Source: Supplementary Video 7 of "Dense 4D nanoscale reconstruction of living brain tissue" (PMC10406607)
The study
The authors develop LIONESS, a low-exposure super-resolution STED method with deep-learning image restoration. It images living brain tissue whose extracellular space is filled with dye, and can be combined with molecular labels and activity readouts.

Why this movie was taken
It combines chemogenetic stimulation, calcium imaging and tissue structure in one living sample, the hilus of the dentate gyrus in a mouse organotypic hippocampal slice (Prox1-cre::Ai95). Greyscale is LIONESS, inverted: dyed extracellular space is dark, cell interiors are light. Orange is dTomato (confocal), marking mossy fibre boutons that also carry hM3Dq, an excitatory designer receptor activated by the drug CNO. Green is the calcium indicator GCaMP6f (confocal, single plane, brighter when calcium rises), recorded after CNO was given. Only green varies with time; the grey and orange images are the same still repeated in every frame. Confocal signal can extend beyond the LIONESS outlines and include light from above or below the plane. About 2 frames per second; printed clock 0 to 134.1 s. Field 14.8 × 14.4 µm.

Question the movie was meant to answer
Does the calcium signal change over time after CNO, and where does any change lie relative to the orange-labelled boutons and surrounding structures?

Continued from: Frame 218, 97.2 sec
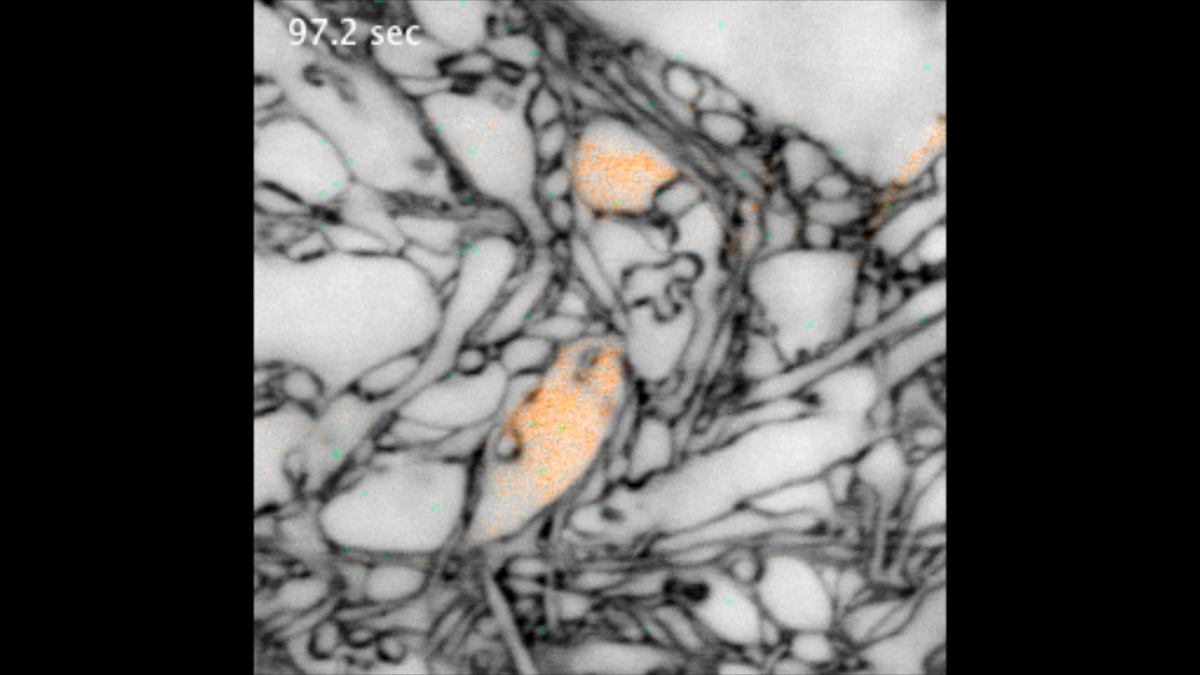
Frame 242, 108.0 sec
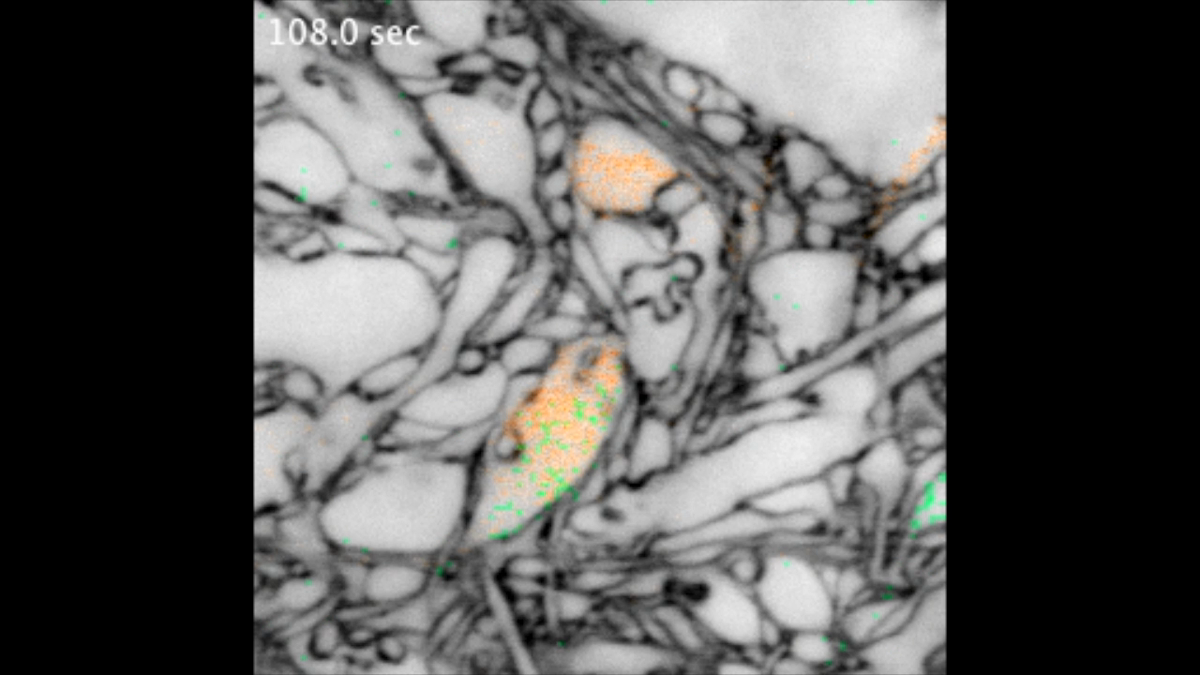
Calcium is rising again in the larger mossy fibre bouton, after more than a minute at rest. Its GCaMP6f shows only a few specks at 104.4 and 106.2 s, slightly more than rest at 107.1 s, then clusters through most of the terminal at 108.0 s, more densely away from the indenting spine, much as at 13.5 s. This second rise rules out bleaching as the reason for the long silence. An onset within 1.8 s suits renewed granule-cell spiking, with hM3Dq probably lowering the threshold for intermittent bursts; IP3-linked release could still contribute.

A process at the field's edge, apparently the one active in the first episode, rises with it and slightly ahead: at 107.1 s it has nearly half its peak coverage while the bouton has barely left rest. It was also the faster riser at 13.5 s. Two such coincident onsets suggest a shared trigger, either common network input or two profiles of one axon, although the process lacks visible dTomato. The smaller bouton stays quiet at this onset, as it did at the first.

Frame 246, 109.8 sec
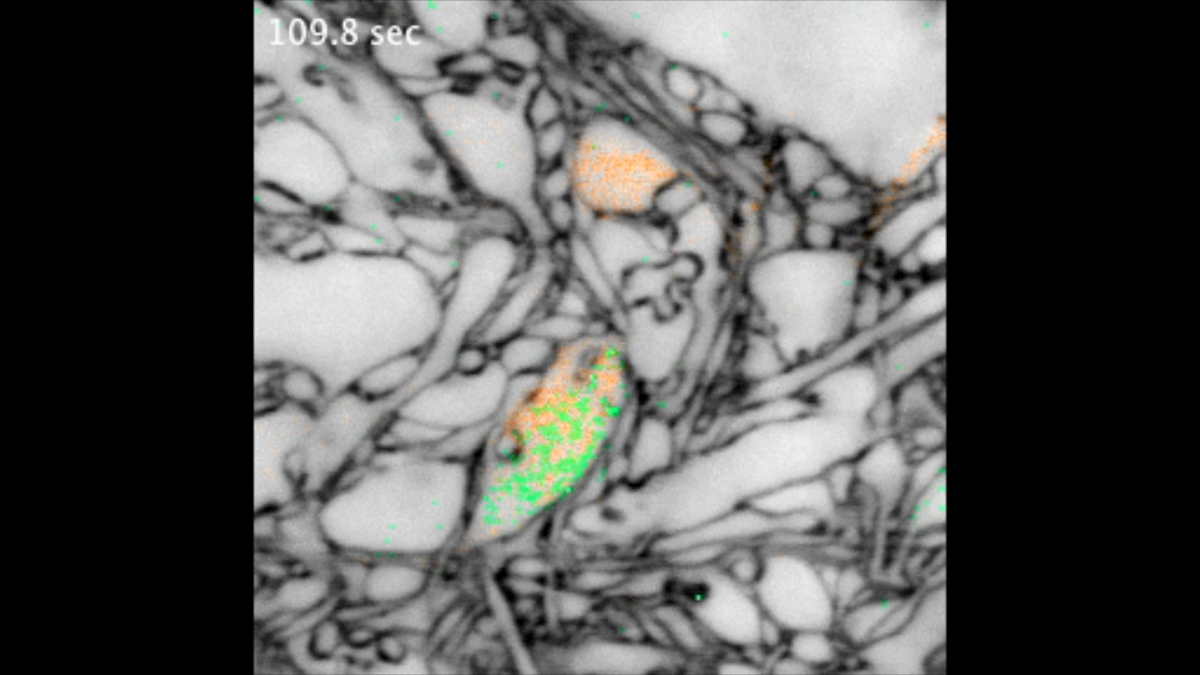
The larger mossy fibre bouton repeats its first calcium response: sparse clusters at 108.0 s become dense GCaMP6f signal through most of the terminal by 108.9 s, with little further net rise by 109.8 s. So similar an upstroke suggests the same mechanism, probably another burst of granule-cell spikes opening voltage-gated calcium channels, with hM3Dq making such bursts easier to trigger. This time the coverage is about three-quarters of the first peak, and the tip farther from the indenting spine stays sparse. A weaker burst, or that tip lying slightly out of the imaged plane, could explain this. The early flattening could mean that entry and clearance now balance.

The process at the field's edge does the opposite, dropping from dense signal at 108.0 s to a few specks by 109.8 s. In the first episode too it was past its brightest when the bouton filled, so the order has repeated. This supports a shared trigger with a briefer rise or faster clearance in that process, though two episodes could still coincide by chance. The smaller bouton and most neighbouring neurites stay at noise level, so the large rise is confined to selected profiles.

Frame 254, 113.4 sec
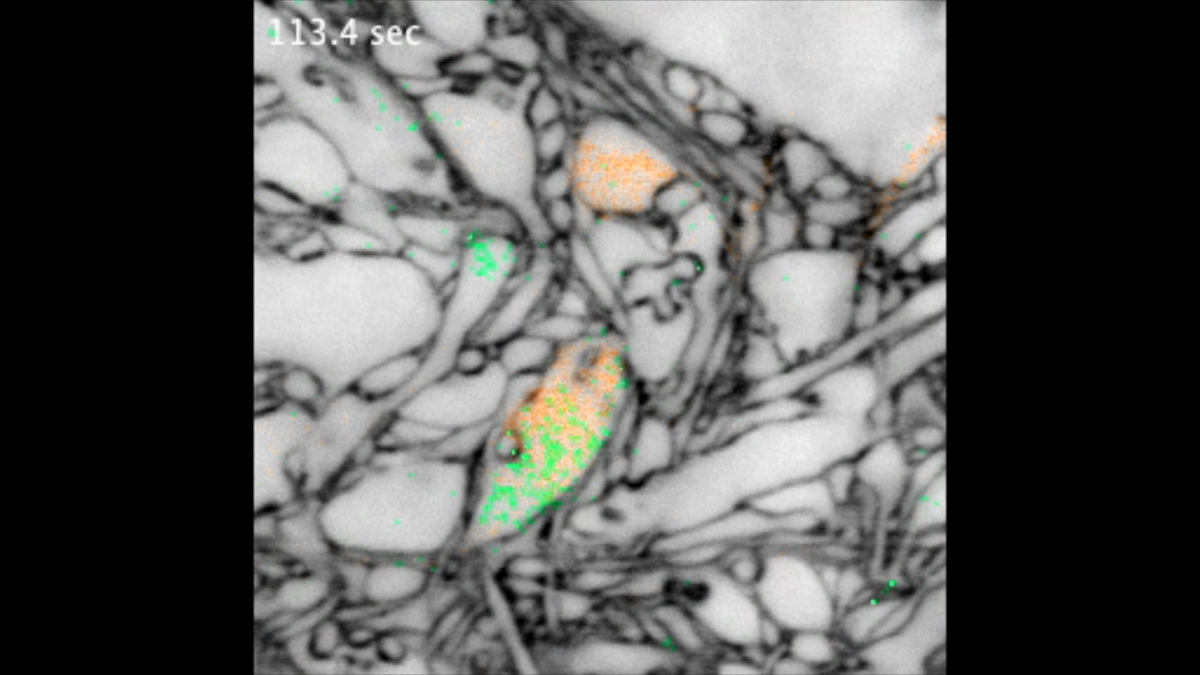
The larger mossy fibre bouton is holding its calcium high, about 5 s after this second rise began. GCaMP6f loses about a quarter of its coverage at 111.6 s, then changes little by 113.4 s. It stays dense except toward the tip farther from the indenting spine, which has been sparse since this episode began. Since pumps and exchangers should already be removing calcium, entry probably continues through repeated granule-cell spikes, with prolonged IP3-linked release as an alternative. The edge process rises briefly again at 111.6 s and fades by 113.4 s.

A new rise appears in the rounded end of a club-ended process, apparently the one that flickered weakly around 90 s. Specks at 112.5 s become a compact cluster by 113.4 s. The lag of over 4 s behind the bouton is far too long for direct synaptic transmission, so it more likely reflects separate spiking or slower network recruitment. The process's shaft stays clear: calcium may be rising locally, or a Prox1-lineage terminal just out of plane may supply the signal. A few specks also appear over processes farther from both boutons at 113.4 s, more than at rest. The smaller bouton shows no clear rise.

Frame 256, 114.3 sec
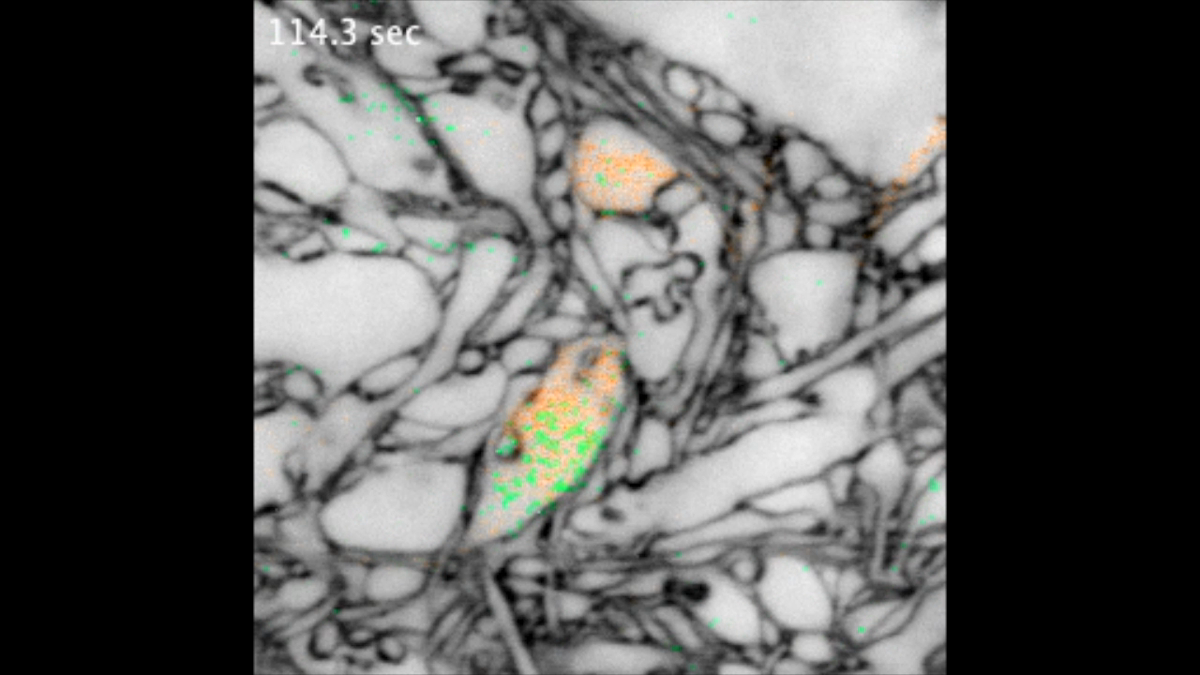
The rounded end of the club-ended process loses its calcium signal within 0.9 s: its compact GCaMP6f cluster at 113.4 s is down to a few specks at the rim by 114.3 s. The whole event spans about 2 s. So brief a rise suits one or a few spikes followed by rapid clearance, as GCaMP6f reports in other neurons, better than prolonged store release. A passing calcium rise in a Prox1-lineage neurite just out of plane remains possible.

The larger mossy fibre bouton still holds high calcium, so entry probably continues there while the neighbour has already recovered. This contrast favours different firing patterns or clearance rates over one shared calcium wave.

Specks now overlie the indenting spine, but in a single frame this is more likely bouton signal from above or below than postsynaptic calcium. The smaller bouton gains a few more specks than its resting flicker, too briefly to call a response.

Over processes farther from both boutons, a loose band of specks is now well above rest for a second frame, so another calcium rise is beginning there. Its outline follows no single process, which points to a Prox1-lineage source just out of plane.

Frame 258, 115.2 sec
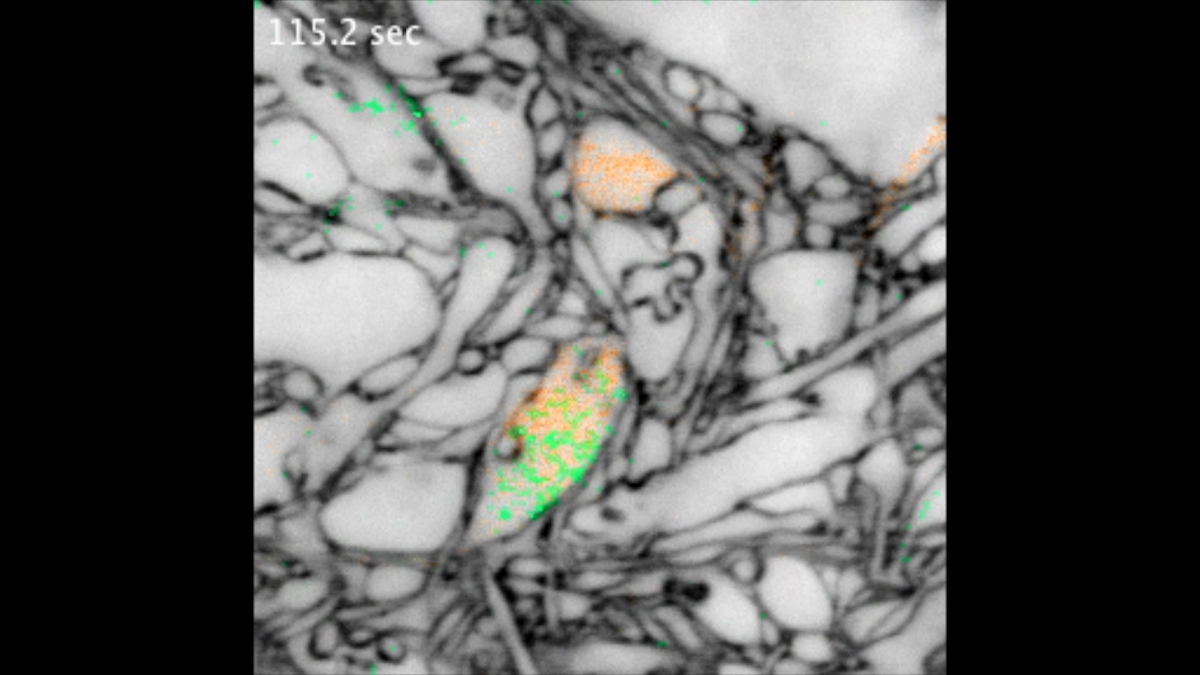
The larger mossy fibre bouton is still holding its calcium high, about 7 s into the second episode. Its GCaMP6f is at least as dense at 115.2 s as at 114.3 s, and some returns to the end farthest from the indenting spine. That end nevertheless remains the sparsest part, as it has been throughout this episode; its frame-to-frame changes are probably photon noise. Pumps and exchangers have had seconds to act, so calcium entry must be roughly keeping pace, most likely through continued granule-cell spiking, with IP3-linked release as an alternative.

The spine's centre is clear again, which supports reading its brief specks as bouton signal from out of plane. The smaller bouton is quiet and the club's rounded end stays near rest.

The loose specks over unlabelled processes far from both boutons now gather into a tighter cluster in the same area, in a third raised frame, so this is a real calcium rise. The cluster crosses an extracellular cleft, so its source is perhaps a Prox1-lineage axon or small bouton just above or below the plane.

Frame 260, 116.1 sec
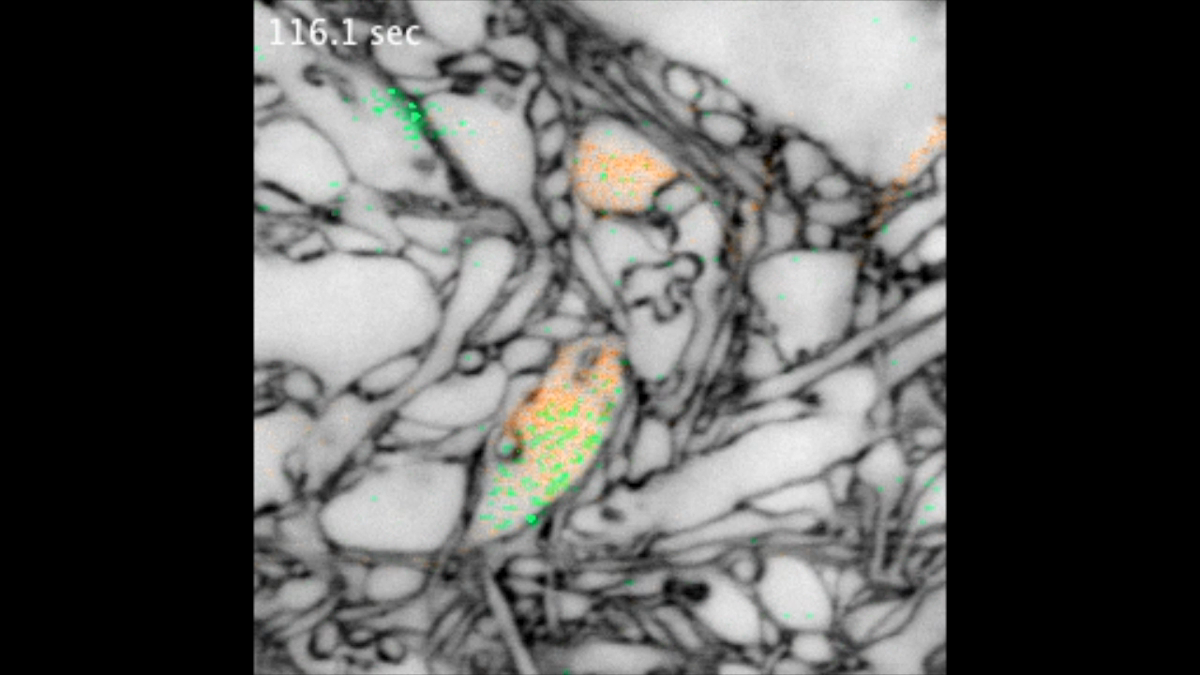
The larger mossy fibre bouton still holds raised calcium about 8 s into its episode, but is probably starting to decline. Its GCaMP6f loses about a quarter of its coverage by 116.1 s, with clusters smaller and more widely spaced through the terminal and few in the tip farther from the indenting spine. A loss nearly everywhere would suit pumps and exchangers beginning to outpace entry as granule-cell spiking slows, but one frame cannot separate this from photon noise. A speck in the spine again is most simply out-of-plane bouton signal.

Far from both boutons, the calcium signal strengthens instead. Specks loosely spread at 115.2 s are now a denser cluster that spans the cleft between two large unlabelled processes, in the same place as before. Because it crosses the cleft and fills neither process, the source is probably a Prox1-lineage axon or bouton just out of plane, recruited seconds after the larger bouton.

The smaller bouton shows about a dozen specks spread through it, more than its resting flicker, so it may be starting to respond.

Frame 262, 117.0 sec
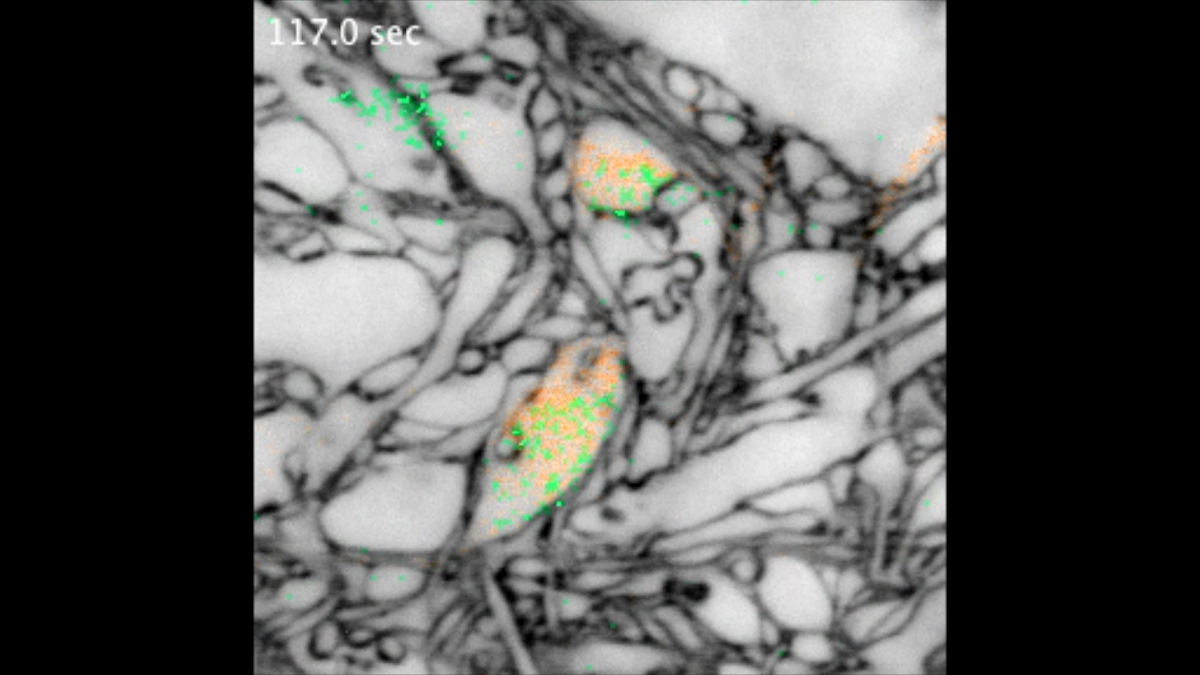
The smaller mossy fibre bouton now raises its calcium clearly, more strongly than in its faint rise at about 22-30 s. The scattered specks at 116.1 s become GCaMP6f clusters by 117.0 s, densest toward one corner and the adjoining edge, where a little signal spills past the outline, probably from bouton volume just out of plane. For this moment its coverage matches that of the larger bouton, which is past its peak. An onset within 0.9 s suits granule-cell spiking that opens voltage-gated channels, though one frame cannot establish how long it lasts.

Its delay of about 9 s behind the larger bouton is far too long for one spike travelling along a shared axon, so a different granule cell, recruited later, is more likely. A similar lag in the first episode makes delayed recruitment more plausible than chance, though two cases cannot prove it.

The distant signal astride the cleft reaches its densest so far, without a consistent shift in position, which suits an active Prox1-lineage axon or bouton out of plane. The larger bouton remains raised, unchanged from the frame before.

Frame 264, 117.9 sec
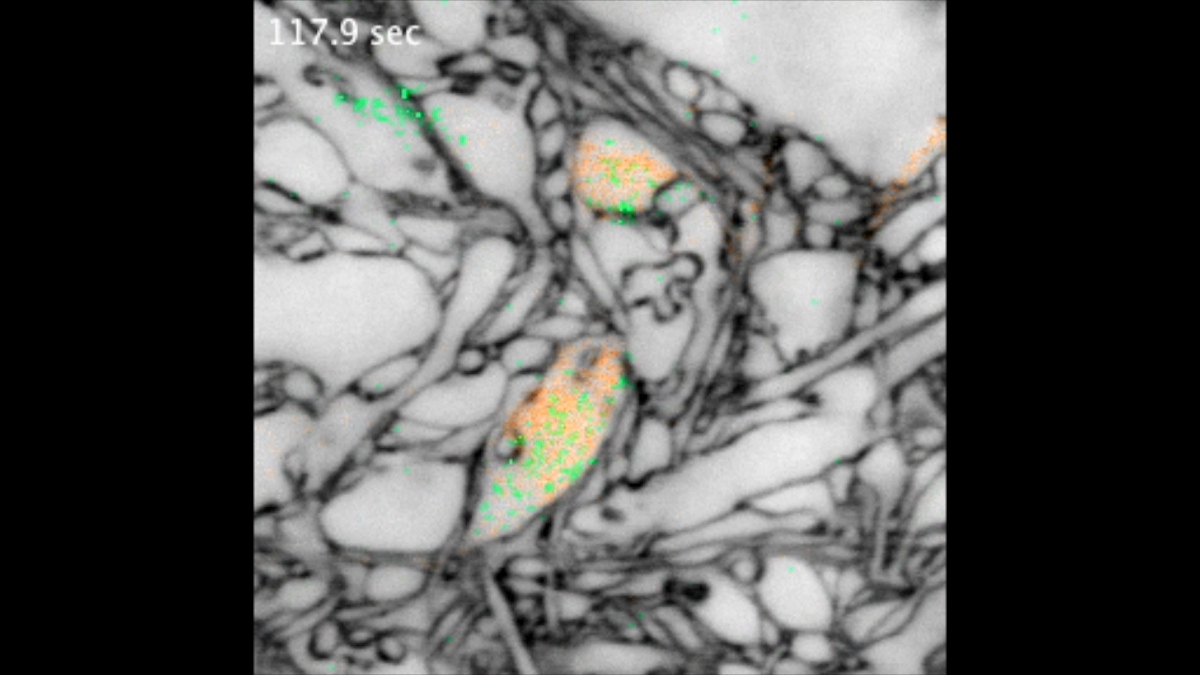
The smaller mossy fibre bouton keeps its calcium raised for a second frame, which confirms a real response. Its GCaMP6f is already sparser at 117.9 s, at about two-thirds of the previous coverage: the cluster at one corner has broken up, while that along the adjoining edge persists and scattered specks remain inside. A few granule-cell spikes, followed by clearance, would fit so early a decline better than the sustained burst suggested for the larger bouton. The shifting clusters probably reflect few photons rather than calcium moving through the terminal.

The larger bouton still holds raised calcium nearly 10 s into its episode, but it is slowly losing signal: its coverage is now well under two-thirds of that at 115.2 s. Removal is therefore probably beginning to exceed entry as spiking slows.

The distant signal thins and appears mainly over one neighbouring process. With so few specks this apparent shift is within photon noise, so one stationary source about 2 µm long, just above or below the plane, still fits best.

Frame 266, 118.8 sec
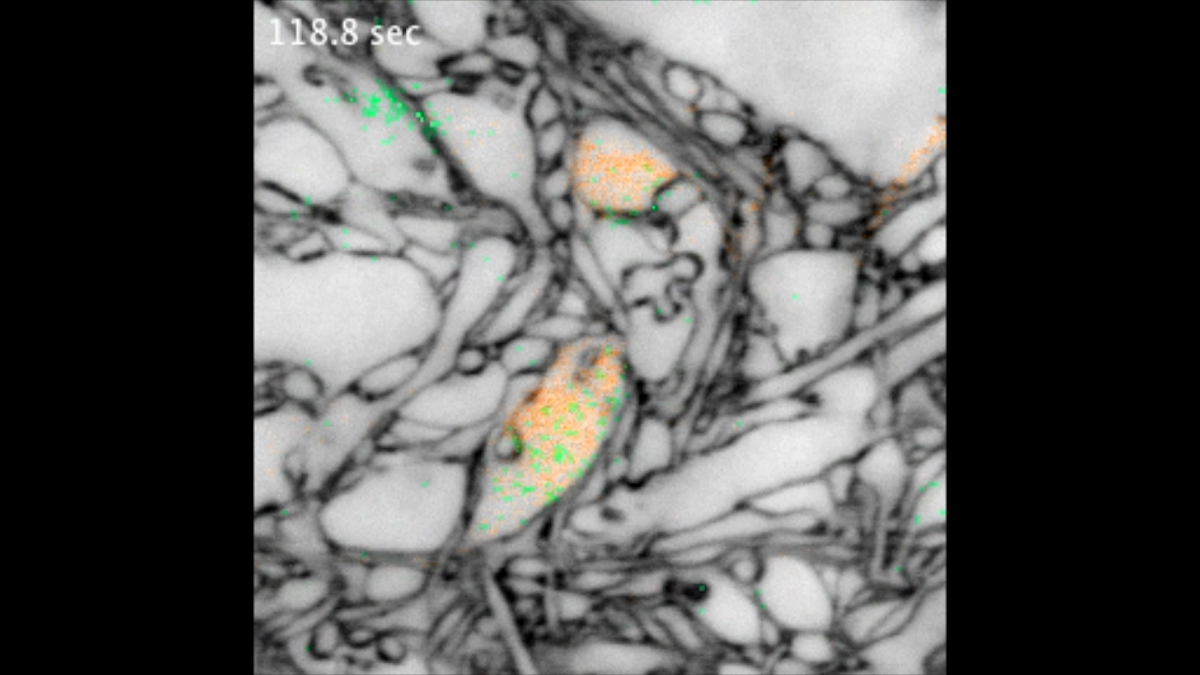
The smaller mossy fibre bouton is clearing its calcium rise about 2 s after it began: the GCaMP6f inside it falls to isolated specks by 118.8 s, with a few left along the edge where the signal was densest, still somewhat above rest. So short a rise suits a few granule-cell spikes, with pumps, exchangers and buffers then removing the calcium. Sustained IP3-driven store release would probably last longer.

The larger bouton also loses more signal, its clusters becoming smaller and more widely spaced throughout the terminal, so its decline has continued for several frames. About 11 s into this episode, clearance is probably exceeding entry, although in the first episode similar declines were interrupted by fresh rises.

The distant signal persists at about the same density and again overlies both the cleft and the neighbouring process. No steady movement is detectable, which supports one stationary source out of plane, probably a Prox1-lineage axon or bouton. Its persistence while the smaller bouton recovers suggests separate firing.

